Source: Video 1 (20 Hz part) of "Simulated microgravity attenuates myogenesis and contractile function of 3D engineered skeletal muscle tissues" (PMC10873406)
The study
The authors grow small 3D muscle tissues from C2C12 mouse myoblasts in a collagen/Matrigel gel held between two PDMS posts, one flexible and one rigid. They use them to study muscle formation and function, in standard gravity and in simulated microgravity on a random positioning machine.

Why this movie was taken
It is part of the basic description of the tissue model, and appears to show ordinary culture, not simulated microgravity. One tissue is seen spanning its two posts; the frames do not label which post is flexible. Greyscale camera view, no fluorescent marker. Field pulses (20 V, 4 ms) are given in warm differentiation medium; the caption points to the 20 Hz setting, while a companion file covers 1 Hz. Post deflection is normally recorded at 30 frames per second and used to calculate force. The movie has 154 frames. No clock or scale bar is printed; tissue age and stimulus start and stop times are not given for this file.

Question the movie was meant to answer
Does the tissue or either post move during 20 Hz electrical stimulation, and if so, how does the movement change over time?

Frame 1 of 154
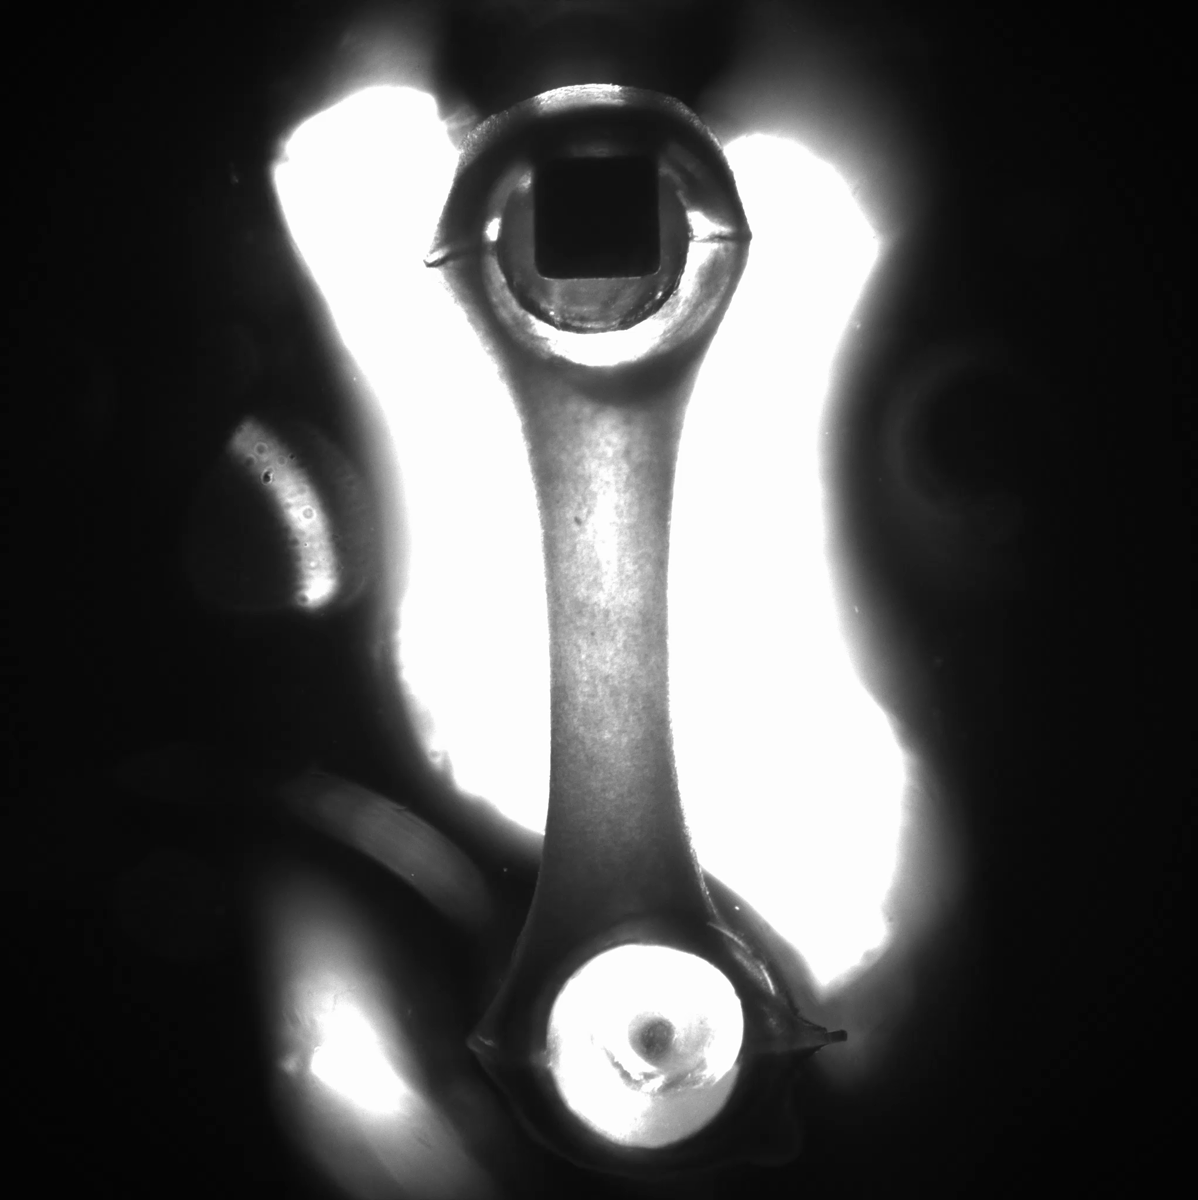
C2C12 myoblasts, once compacted in a collagen/Matrigel gel, stop dividing and fuse into multinucleated myotubes that tend to align along the line of tension between two anchors. Here the cells and matrix have drawn themselves into a dense strap, narrow and concave-sided at mid-length and flaring into collars that wrap both PDMS posts. That waisted outline is the mark of cells pulling inward on a gel held at its ends, so the tissue already carries passive tension; individual myotubes cannot be resolved in this transmitted-light view.

In skeletal muscle generally, a field pulse depolarises the myotube membrane, calcium leaves the sarcoplasmic reticulum, and actomyosin shortens the sarcomeres. Pulses at 20 Hz arrive every 50 ms, often faster than an immature myotube can clear calcium and relax, so twitches would be expected to fuse into a sustained, tetanus-like contraction. Shortening should then draw the flexible post toward the rigid one, and post stiffness converts that deflection into force.

For now, the tissue is intact, with no visible tear or slippage from either post. One frame cannot show whether stimulation has begun or which post yields, so I take this as a provisional reference rather than proven rest.

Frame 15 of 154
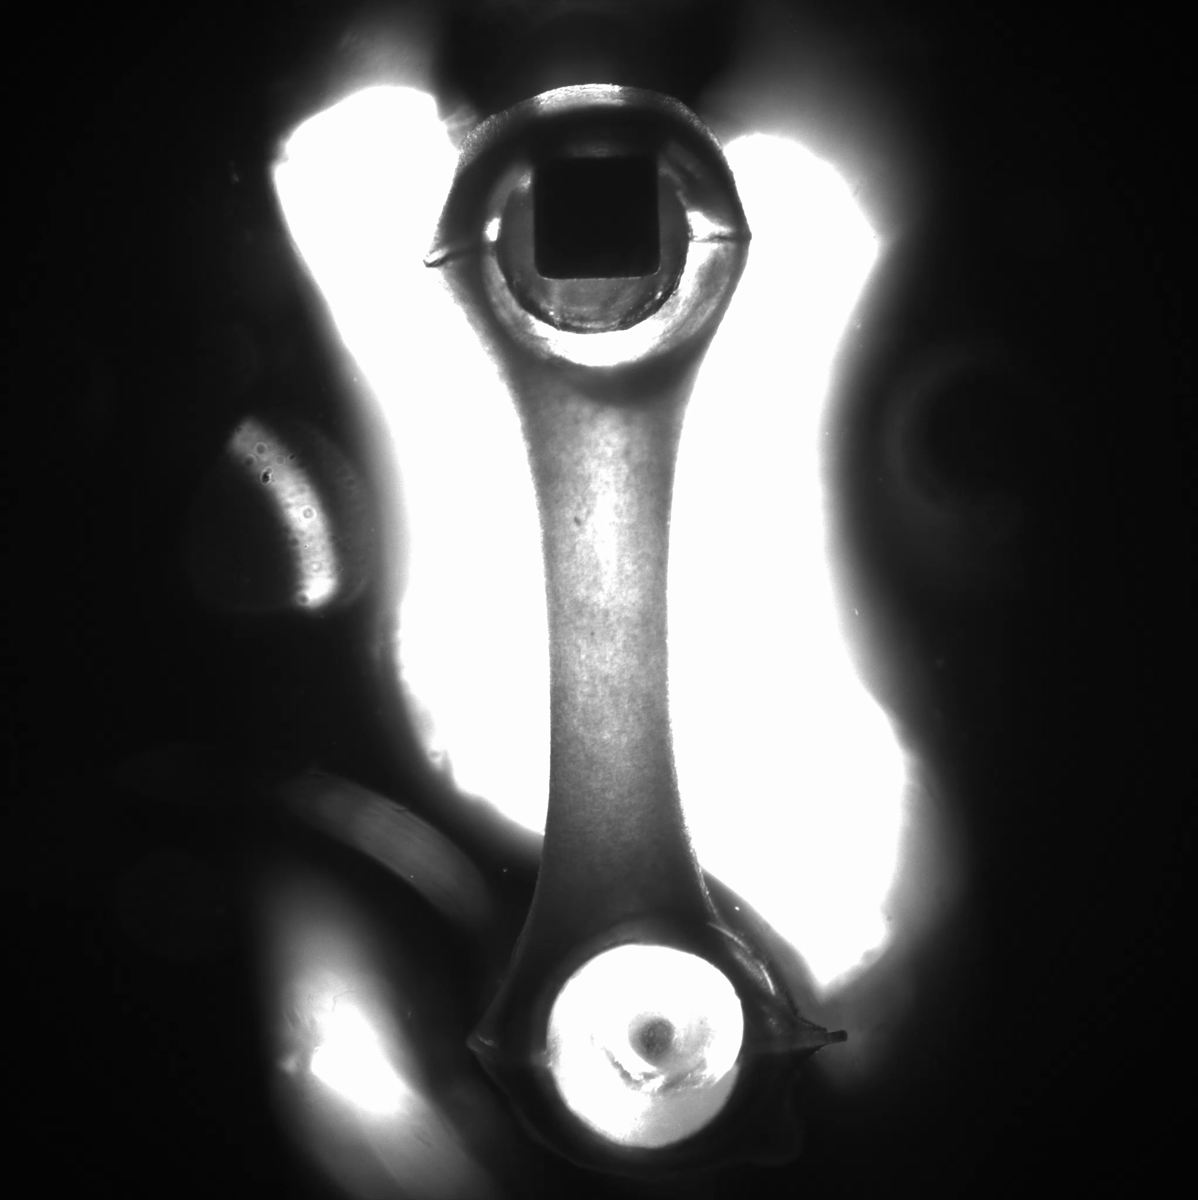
The muscle tissue holds a steady mechanical balance over these frames, with its inward pull matched by the resistance of the posts. Both posts, the collars around them and the waist of the strap stay in place, and a small dark speck within the tissue does not shift along its length, so I see no shortening, local or overall.

The likeliest reading is a quiescent baseline before the pulses begin, when the load on the posts would be the passive tension from cell traction and compacted matrix. A fully fused tetanus already under way before the first frame would also look still, and a contraction too weak to bend the post visibly cannot be excluded. A later inward jump of one post would favour baseline, whereas an outward relaxation would mean the myotubes were already contracting here.

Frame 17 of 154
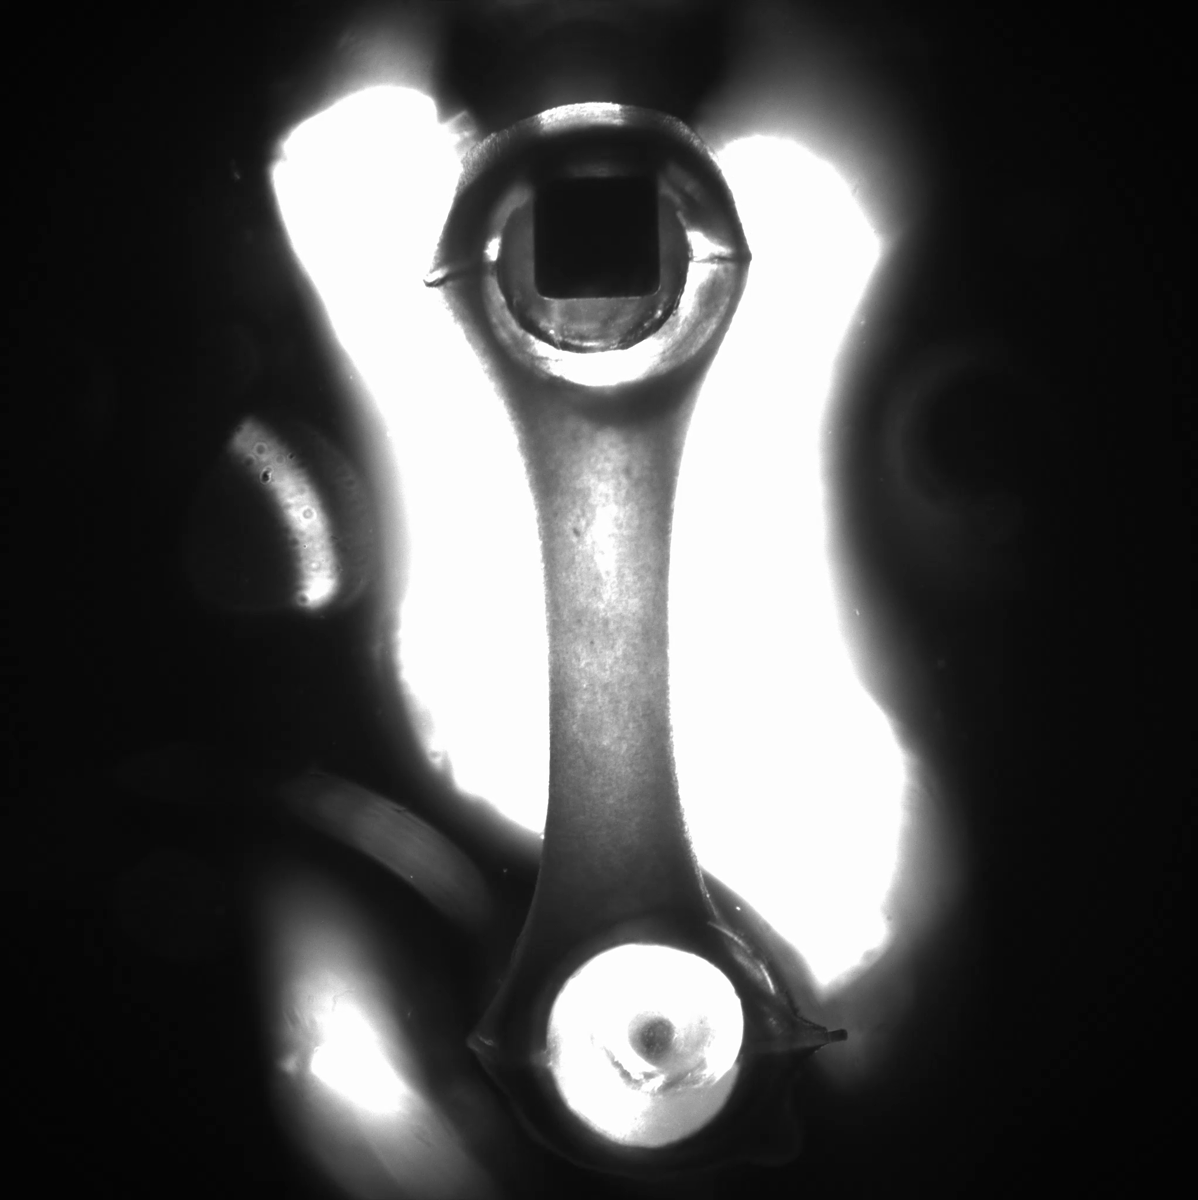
The myotubes have begun to contract actively, and their shortening bends one post inward. The post with the dark square core moves toward its neighbour, by a small step first and about twice as much in the next frame, reducing post spacing by roughly 2–3%. The other post also leans inward, but only by about one-fortieth as much, while the surroundings hold still. The tissue is therefore pulling on both anchors from within, and the post that yields is the flexible one. Its collar travels with it without slipping, so force is reaching the anchor.

The speck within the strap also moves toward the rigid post, but only a little over half as far, so the muscle between the speck and the flexible post is itself shortening.

This inward jump supports the quiescent baseline over an earlier tetanus. At 30 frames per second, two intervals last about 67 ms, room for only one or two pulses. Calcium release and cross-bridge cycling probably drive this rising phase; whether successive twitches will fuse is not yet visible.

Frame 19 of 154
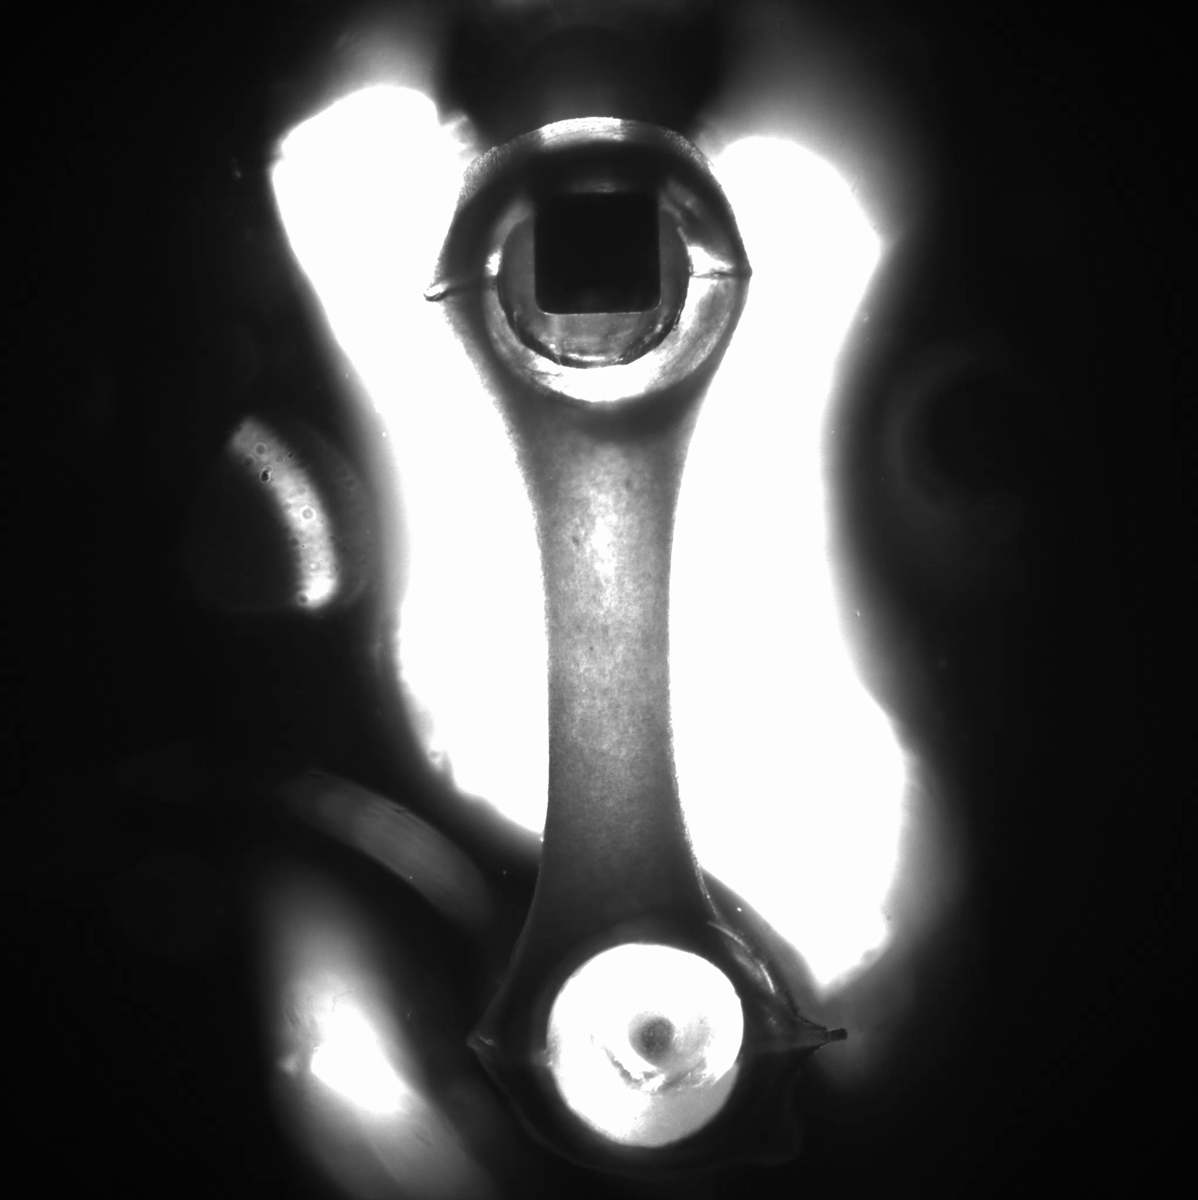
The muscle is still shortening against the flexible post, but the pull is beginning to slow. The post moves inward in both new frames, closing the spacing by about another 2%, to a little over 4% in total, in steps smaller than the largest one before. Its collar rides with it, the rigid post gives by only a tiny fraction as much, and the speck follows by a little over half as much, so muscle on both sides of the speck is shortening.

The post has not sprung back between frames. If this file also runs at 30 frames per second, the four intervals of inward motion last about 130 ms, enough for two or three pulses. That favours summation, with each pulse probably releasing calcium before the myotubes have relaxed from the last, although a small ripple could fall between frames.

The slowing probably reflects the bent post's rising elastic resistance as contractile force nears a plateau. Whether the tissue holds a fused tetanus remains open.

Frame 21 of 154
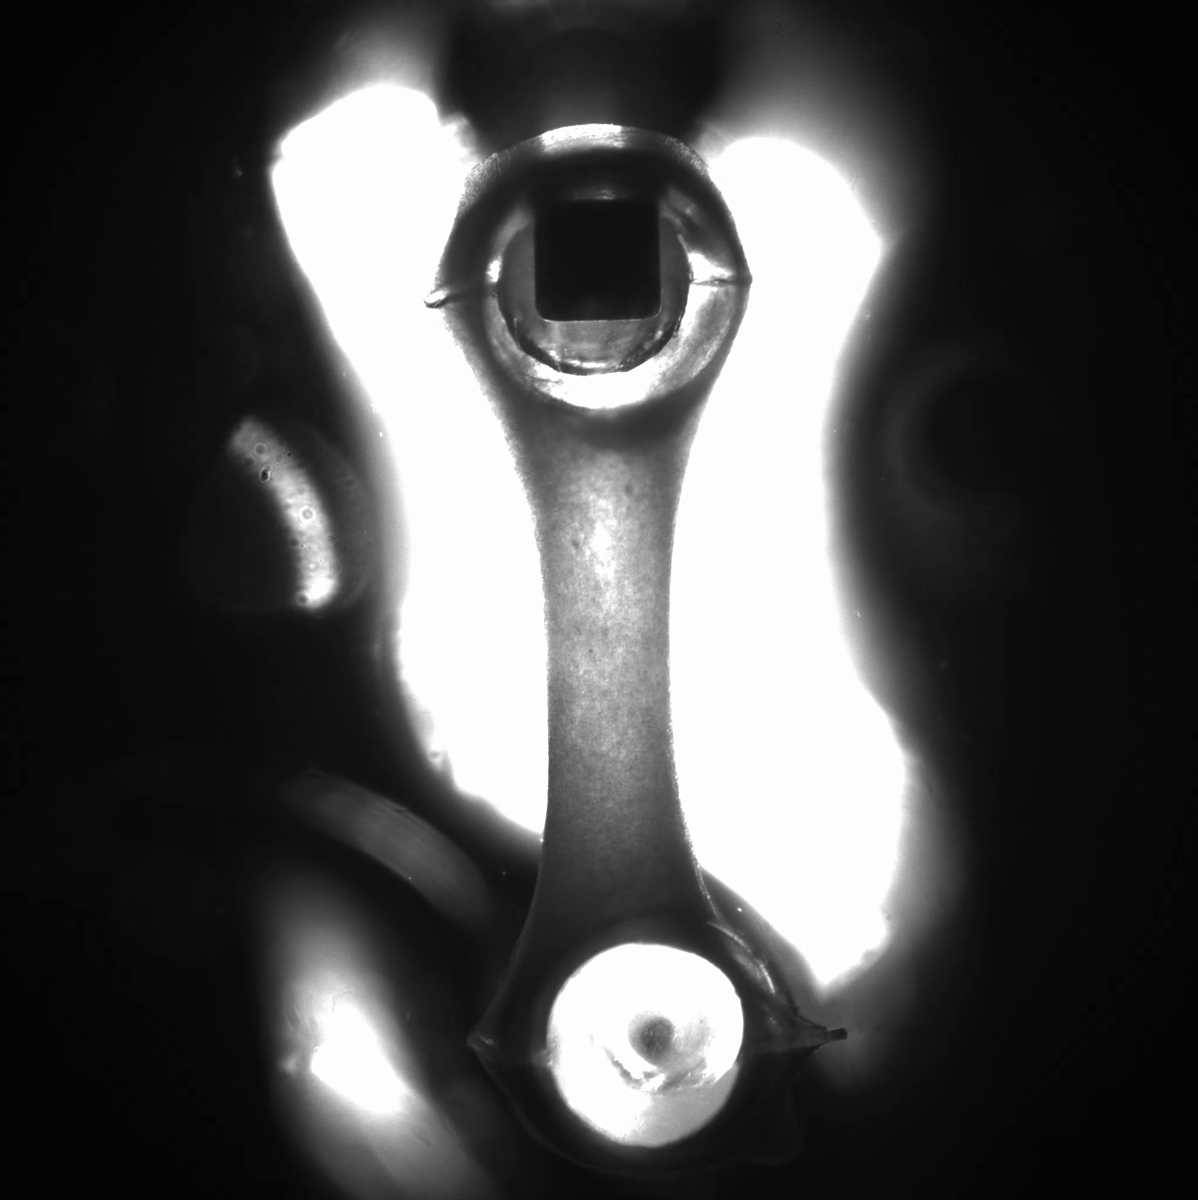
The muscle is still gaining force on the flexible post, but more slowly, as a contraction nearing its plateau would. The post bends further inward in both frames, with the second step about 70% of the first; the spacing closes by about 1%, to roughly 5% in total. Its collar moves with it and the rigid post barely gives. The strap follows by about half as much at the speck and by about a quarter closer to the rigid post, so shortening is spread along the tissue.

No inward step has reversed since the rise began, about 200 ms or four pulses if the file runs at 30 frames per second. Because 20 Hz pulses would then fall at different points between frames, a large relaxation after each pulse should have appeared as a backward step, so summation is better supported than before. Calcium probably stays raised between pulses, while the slowing fits cross-bridges shortening more slowly against a stiffening load. A sustained tetanus still needs a plateau to be seen.

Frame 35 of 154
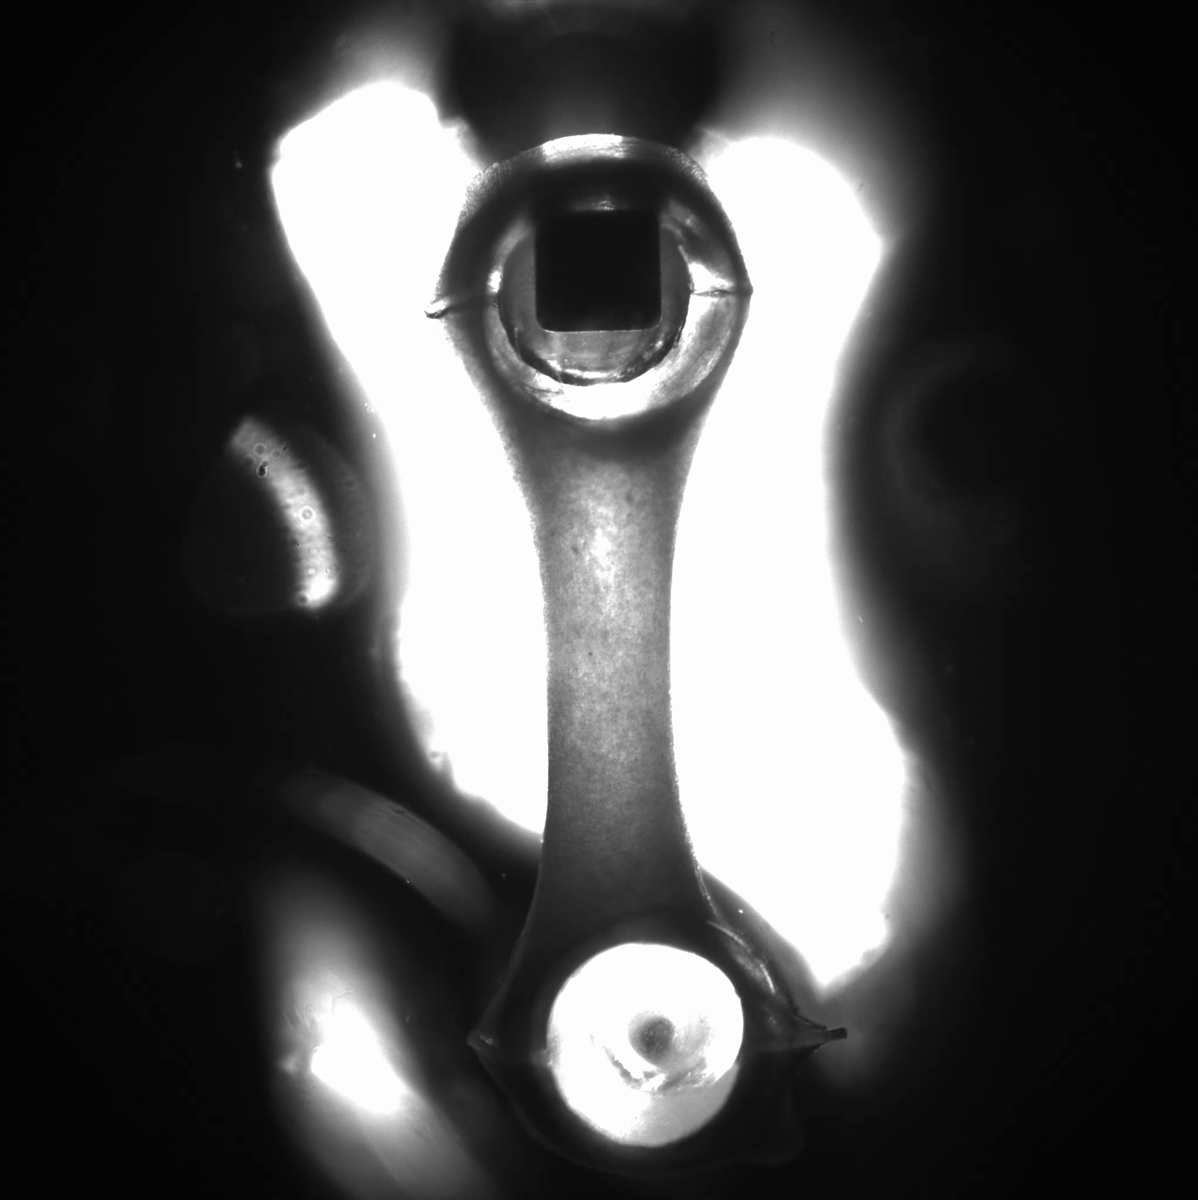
The muscle is approaching a force plateau, as expected of a fused, tetanus-like contraction. The flexible post bends further over roughly the first five frames, closing the spacing by about 0.9%, then keeps creeping inward in ever smaller steps for about another 0.4%, to about 6.5% in total. By the end of the interval it has nearly stopped. The rigid post also leans inward very slightly, by about 2% as much, as it would if the strap pulls on both anchors. Both collars keep their grip, and the speck has followed by about half as much as the flexible post, so the shortening is still shared along the length.

If the file runs at 30 frames per second, the slow phase lasts about 300 ms, or six pulses at 20 Hz, without a visible dip. Calcium probably stays high enough between pulses for cross-bridges to keep cycling, so force still rises a little while the pull comes into balance with the post's elastic recoil. That strengthens the case for fusion over separate twitches, although viscous damping by the gel could still hide a fine ripple.

